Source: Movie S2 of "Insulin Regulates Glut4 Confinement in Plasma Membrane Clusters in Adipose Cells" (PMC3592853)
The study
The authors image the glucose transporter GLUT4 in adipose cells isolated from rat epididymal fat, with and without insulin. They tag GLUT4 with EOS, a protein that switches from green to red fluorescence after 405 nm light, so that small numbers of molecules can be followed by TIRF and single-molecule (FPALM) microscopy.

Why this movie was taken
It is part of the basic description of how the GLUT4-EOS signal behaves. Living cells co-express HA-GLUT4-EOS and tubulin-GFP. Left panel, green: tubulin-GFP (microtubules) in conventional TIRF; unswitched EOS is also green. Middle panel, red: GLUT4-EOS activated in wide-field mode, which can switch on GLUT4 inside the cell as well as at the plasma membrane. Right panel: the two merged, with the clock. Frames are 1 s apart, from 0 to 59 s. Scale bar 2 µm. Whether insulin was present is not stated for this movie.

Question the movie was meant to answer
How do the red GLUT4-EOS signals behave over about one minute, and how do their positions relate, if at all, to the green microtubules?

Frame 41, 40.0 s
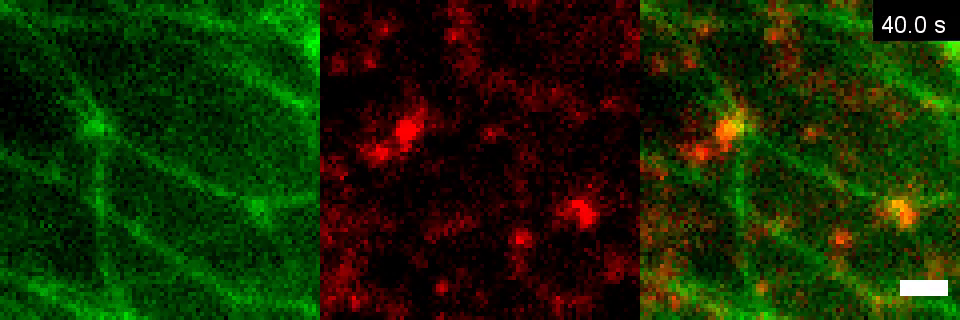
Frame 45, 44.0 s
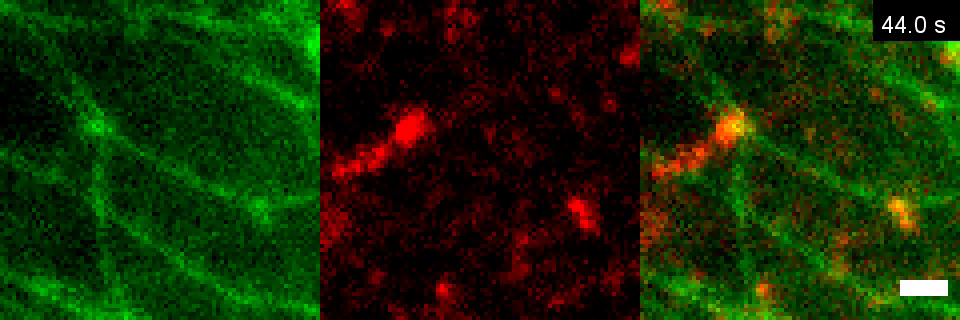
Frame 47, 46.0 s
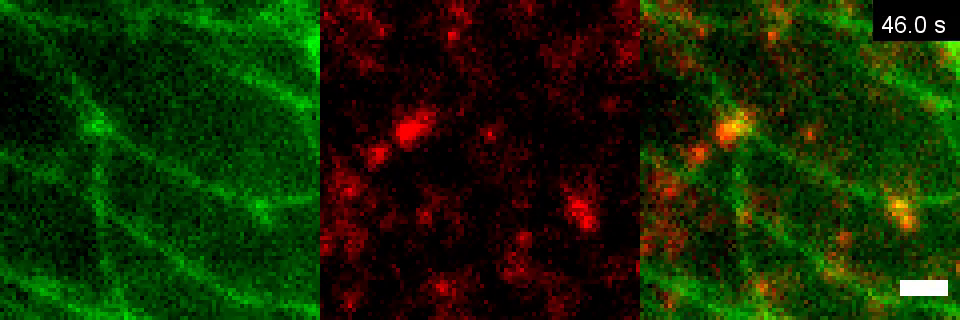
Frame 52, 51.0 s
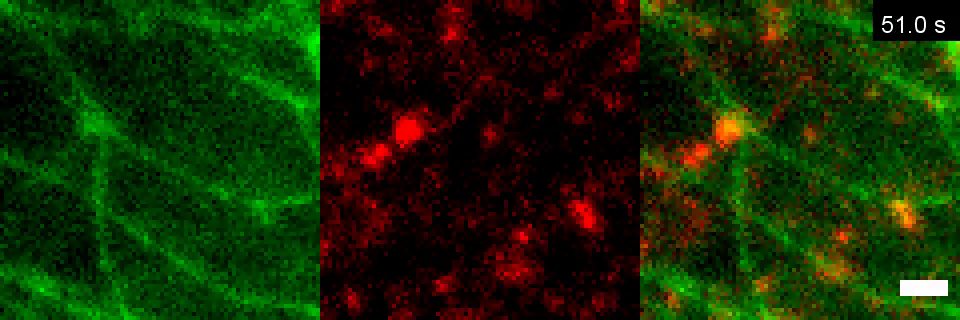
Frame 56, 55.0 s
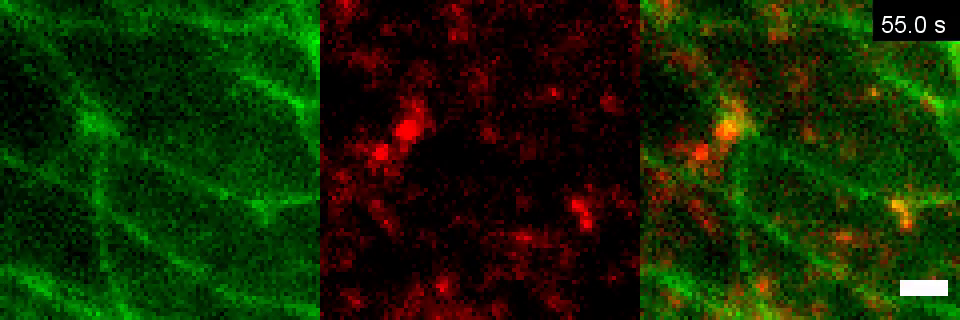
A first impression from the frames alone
The store may sit on a hidden straight line extending both ways across microtubule-free gaps. Seen: the store-neighbour-outer spot chain spans about 3.6 µm at 44 s, with weaker versions at 13, 29 and 59 s. On the opposite side, weak signal leaves the store toward the upper right at 45 s, and a thin line over 3 µm long appears at 51 s while the neighbour lengthens the other way. The two arms look roughly collinear, and the store is often elongated along the same axis (for example at 8, 10 and 15 s). No visible tubulin-GFP fibre follows most of this axis. Inference: a long tubular endosome, an actin or intermediate filament, a microtubule above the TIRF layer, or a membrane fold could organise GLUT4 along it. The notes treat the two arms separately.

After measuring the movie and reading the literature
Faint GLUT4 line off the bright microtubules
In one rat fat cell, a bright patch of the glucose transporter GLUT4 has a faint, persistent GLUT4 line on one side with no clear microtubule under it, but the spots on the other side are not on the same straight line, and similar faint lines occur elsewhere in the field.

GLUT4, the insulin-regulated glucose transporter, waits inside fat cells in stores and travels on microtubules. The first reader suggested that the bright store in this movie sits on a hidden straight line running both ways through microtubule-free space.

The single axis is not supported. In 6 of 6 frames fitted, the upper-right line misses the store centre by 0.6-1.1 µm; it runs at 38-53 degrees and the lower-left chain at 32-41. The lower-left side is separate spots whose outer gap has positive contrast in only 55% of frames. The upper-right arm's brightness does not follow the gap or the neighbour (rho 0.08 and 0.04).

The upper-right arm itself is real as a persistent line, in one store of one cell. It is present in the mean of all frames, and a line fitted on half the frames predicts the other half (contrast 16.6±2.1 and 14.3±2.0, positive in 90-93% of frames). Around the store, rotated searches score highest in this sector. It brightens most at 8, 43, 45 and 51 s, and ends about 2 µm away at a junction with two further GLUT4 tracks. But it is not unusual in this field: a scan finds 35 line-like red features, with the arm giving numbers 23 and 25, and its mean contrast is at the 94.5th percentile of random segments.

No clear microtubule lies under it: green contrast is 3.2±0.3, against 28-40 on three nearby fibres. Weak green is there, however, and could be a dim or deep microtubule, unswitched EOS or bleed-through. The channels are registered. With a field depth of 110 nm, a microtubule mostly above the imaged layer is the simplest account, but this is inferred. Visible microtubules mostly carry little steady GLUT4: 10 of 33 green lines show it. A tubule off microtubules is the main rival. Frames 1 s apart cannot separate transit from a standing tubule; near and far halves brighten with no measurable delay.

The paper uses this movie to show vesicles moving along microtubules and does not describe this line; Figs 1-4, 6, S1 and S3 do not show it. Muscle work already reports GLUT4 at microtubule intersections and tubules longer than 2 µm on microtubules. What remains is a single new example of a known kind of structure, with the filament beneath it unidentified. None of the four other movies opened could test it.

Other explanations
1. GLUT4 endosomal tubule not on a microtubule (about 15%). For: zero-lag brightening of near and far halves, persistence. Against: correlation only 0.32; continuity untested; weak green present.
2. Actin or intermediate-filament track (about 7%). For: no clear tubulin. Against: no marker. The paper's drug data concern surface cluster density, not this line.
3. Membrane fold or cell edge (about 6%). For: fixed, branched line. Against: fluctuates over seconds; no matching clear green ridge.
4. Chance alignment of spots (about 7% for the arm; likely for the two-arm axis). For: 35 line-like features in the field with the arm at 23 and 25; 94.5th percentile. Against: cross-validation and odd/even correlation 0.82 of dim structure, although these show persistence rather than a filament.
5. Channel misregistration: rejected. Isolated red and green spots match at shift 0,0; network cross-correlation peaks within 1 px of zero.
6. Store halo or saturation: affects the first part of the arm; the distal arm is still 12.6±1.7.

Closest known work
Nearest: PMC10171867 (opened, passages), muscle fibres. Same: GLUT4 enriched at microtubule intersections, moving on filamentous tracks, sometimes as tubules longer than 2 µm; static GLUT4 off microtubules is marked. Differs: tissue, and their tubules are on labelled microtubules. Left as new: only a persistent line beside a store in a primary fat cell without clear tubulin, one example.
PMC3423385 (opened, passages): 3T3-L1 TIRF; fusion sites near microtubules, vesicle movement along them. No off-microtubule line from a store in the passages read.
PMC4359092 (opened, passages): human adipose cells; GSV moving over 2 µm along microtubules counted in one-minute, 60-frame TIRF movies. No persistent lines in the passages read.
PMC10373645 (abstract only): GLUT4 held in tubules and vesicles.
PMC10600063 (abstract only): stationary clusters versus monomers; no tubulin relation in the abstract.

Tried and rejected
Straight line through the store centre at 36 deg: no NE ridge. Best-line scan on mean contrast: 52nd percentile, cannot tell a line from spots, so replaced by a weakest-quarter score; that score over the whole field still puts the arm among 35 features. "No tubulin at all" narrowed to "no clear microtubule" after 3.2±0.3 green. Channel shift: none. Raw-intensity correlation 0.43 between arm and neighbour vanished with flank-subtracted contrast (0.04). Outward propagation: no lag found, underpowered at 1 s. A one-segment noise estimate in a check (SD 22.6) was replaced by 400 random segments.

